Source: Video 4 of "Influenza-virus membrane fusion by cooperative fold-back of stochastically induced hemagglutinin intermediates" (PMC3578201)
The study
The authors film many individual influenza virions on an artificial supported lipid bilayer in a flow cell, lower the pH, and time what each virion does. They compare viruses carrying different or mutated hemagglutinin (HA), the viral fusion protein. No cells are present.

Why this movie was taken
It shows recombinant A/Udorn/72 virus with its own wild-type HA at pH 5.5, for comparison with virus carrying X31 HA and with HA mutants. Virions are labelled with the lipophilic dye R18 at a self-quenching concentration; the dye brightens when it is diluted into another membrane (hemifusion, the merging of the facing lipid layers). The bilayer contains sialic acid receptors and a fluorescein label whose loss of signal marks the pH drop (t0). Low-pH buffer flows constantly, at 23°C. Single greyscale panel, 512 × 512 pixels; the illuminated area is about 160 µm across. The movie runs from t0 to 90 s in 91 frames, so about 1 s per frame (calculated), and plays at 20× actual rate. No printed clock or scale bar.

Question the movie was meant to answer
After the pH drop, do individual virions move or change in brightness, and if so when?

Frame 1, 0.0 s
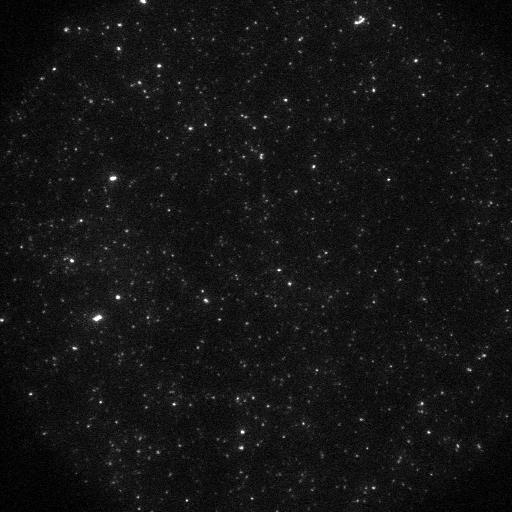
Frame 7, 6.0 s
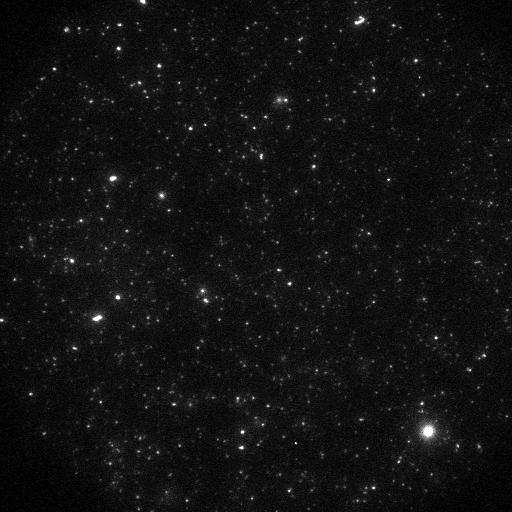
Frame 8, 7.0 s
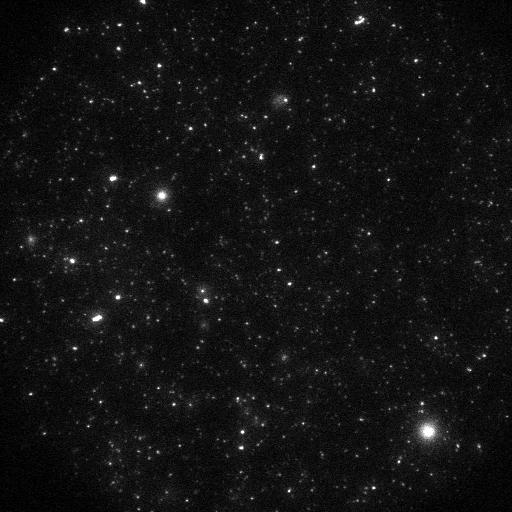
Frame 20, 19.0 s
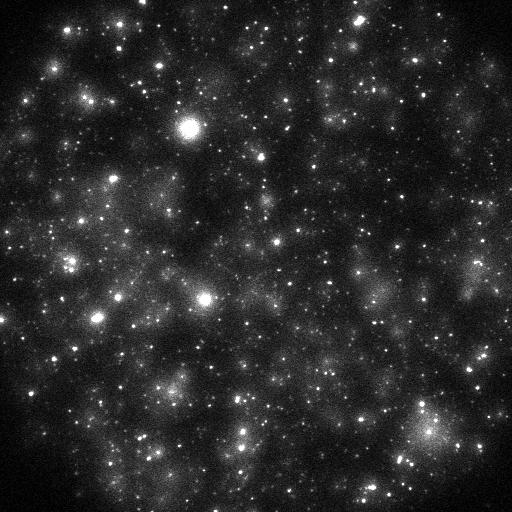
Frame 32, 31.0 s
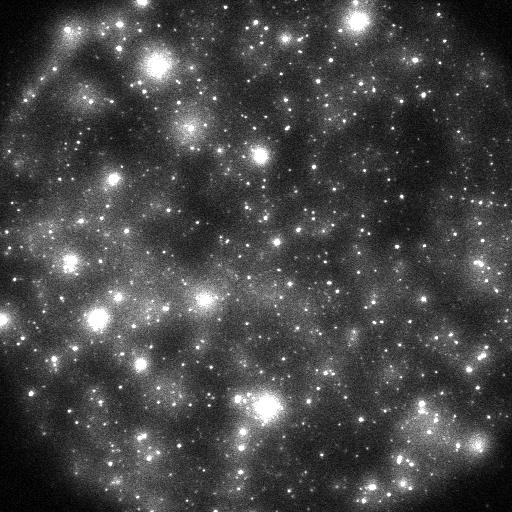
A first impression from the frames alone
Acidified Udorn virions hold position from the first frame, with no visible slide-then-arrest phase before hemifusion. Seen: compact spots keep their places against constant flow, including virions that flare late (right of centre at 86 s) and virions that never flare. In the study's X31 movie, by the earlier comparison in the notes, many virions slip downstream in the first frames and then stop. Inference: Udorn HA grips the receptors strongly enough, or the virions settled long enough, that any arrest by fusion-peptide insertion is hidden. Arrest therefore cannot serve as a readout of insertion here, and holding a virion firmly is clearly not enough to trigger hemifusion. Another option is that insertion occurs within the first second.

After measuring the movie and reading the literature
Udorn flu particles barely slide after acidification
Nearly all flu particles carrying Udorn hemagglutinin (all but about 3 of 602 spots) stay in place under flow once acid arrives, as the paper reports, and the matching mutants suggest this is because their fusion machinery springs early enough to anchor them.

What could not be tested comes first: no movie shows wild-type Udorn virions before the acid arrives, there is one Udorn clip, and receptor binding was never varied. The cause is therefore inferred from mutants.

Influenza virions resting on a receptor-bearing membrane are pushed along by flow until fusion peptides of hemagglutinin (HA) insert and anchor them. The first reader noticed that Udorn virions do not show this slide. As a statement about the population it is right: 241 of 245 bright spots and 350 of 358 dim spots are in place one second later, 236 of 245 and 350 of 358 after nine seconds, without field drift. As an absolute it is wrong. A directed-track search found 3 of 602 spots sliding downstream and stopping within the first few frames, none upstream, and kymographs show two of them plainly, moving 7 to 8 pixels before holding.

The same search finds 220 of 784 sliders in X31 (Video 1) and 47 of 451 in S4G-Udorn (Video 6), but 2 of 454 in G4S-X31 (Video 5) and 1 of 587 in D112A-Udorn (Video 8). Motion thus follows residues of the fusion-peptide pocket, not which strain's receptor-binding head is present. This speaks against the reader's grip or settling account as the main cause and for the reader's other option, very early insertion. It is one movie per virus.

A result that cuts the other way: X31 virions are also nearly still at neutral pH in Video 10 (0 of 622 sliders), and slide only as pH falls (75 of 670); in Video 9 they creep. Stillness alone is therefore not evidence of insertion. Acid first loosens virions; Udorn virions seem to lock before or while this happens. The clip opens at the tail of the pH drop, so the locking is not seen for most virions.

The reader is right that arrest times cannot be collected for Udorn. The authors plot Udorn from pH drop to hemifusion instead. That a held virion need not fuse at once is also theirs: arrest is a long-lived step before hemifusion, and the two lags are uncorrelated for X31.

The source paper states the finding, the mutant comparison and the doubts about neutral-pH insertion and defects. A follow-up reports faster bulk conversion of Udorn HA. All that is left is a small exception: the Results say no directed motion at any time point, the Methods say 'nearly 100%', and the clip supports the latter.

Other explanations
1) Tighter receptor grip by Udorn HA, about 0.07 as main cause. For: X31 too is held at neutral pH in Video 10, so receptor attachment can hold virions. Against: S4G-Udorn differs in HA2 residue 4, in the fusion-peptide pocket, and slides. Missing tests: sialidase, receptor density, soluble receptor. 2) Longer settling or weaker flow, about 0.04. Against: one protocol stated, pH drop at 7 min and 0.075 ml/min except Video 2; flow cannot be measured in the clip, though the 3 sliders show flow in the same direction as in the other movies. 3) Bilayer or virion defects, about 0.07 as main cause. The authors assign about 20% of still X31 and S4G virions to it; it would not follow point mutations, but each mutant rests on one movie here. 4) Detection, sampling or display artefact, about 0.02: the same detector finds sliding in Videos 1, 6 and 10, and Video 4 is sampled about twice as fast as 1 and 6.

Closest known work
PMC3578201 (opened, source): same observation, same comparison and the decisive point-mutant test. Left as new: only the 3 of 602 Udorn spots that visibly slide and arrest in the authors' own clip, a small exception to one sentence. PMC4755761 (opened by keyword passages): states that X31 and related Udorn mutants were the ones mobile at pH drop with a separate arrest, and reports complete conversion of Udorn HA by 1 min against 60 min for X31; differs in using bulk biochemistry and simulation. PMC6107293 (opened by keyword passages): near-irreversible multivalent receptor binding and neuraminidase-driven rolling; bears on the grip rival, not on fusion-peptide arrest.

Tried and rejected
Could not be run: Udorn before t0, sub-second tracking, receptor-density or sialidase tests, Video 7, a replicate Udorn movie. Rejected: field drift and duplicate frames; chance matching, about 3%; brightness selection, since dim spots are as still as bright ones in the main movie (350/358); streaking within exposures, isotropic in the main movie but elongated along flow in Videos 1 and 6. Against my reading: my first report said there was no clear directed excess in the main movie, but unmatched pairs are 9 downstream to 3 upstream and three tracks are real sliders. In Video 8, 43/279 bright spots at +9 had no spot there at the start and only 368/419 dim spots were kept, which I take as flaring and glare, untested, since directed movers are 1 downstream to 2 upstream. Video 9 (X31 at neutral pH) shows mild creep, 92/101 bright still at +9 and 25 downstream pairs to 6, so neutral-pH X31 is slow, not fixed.

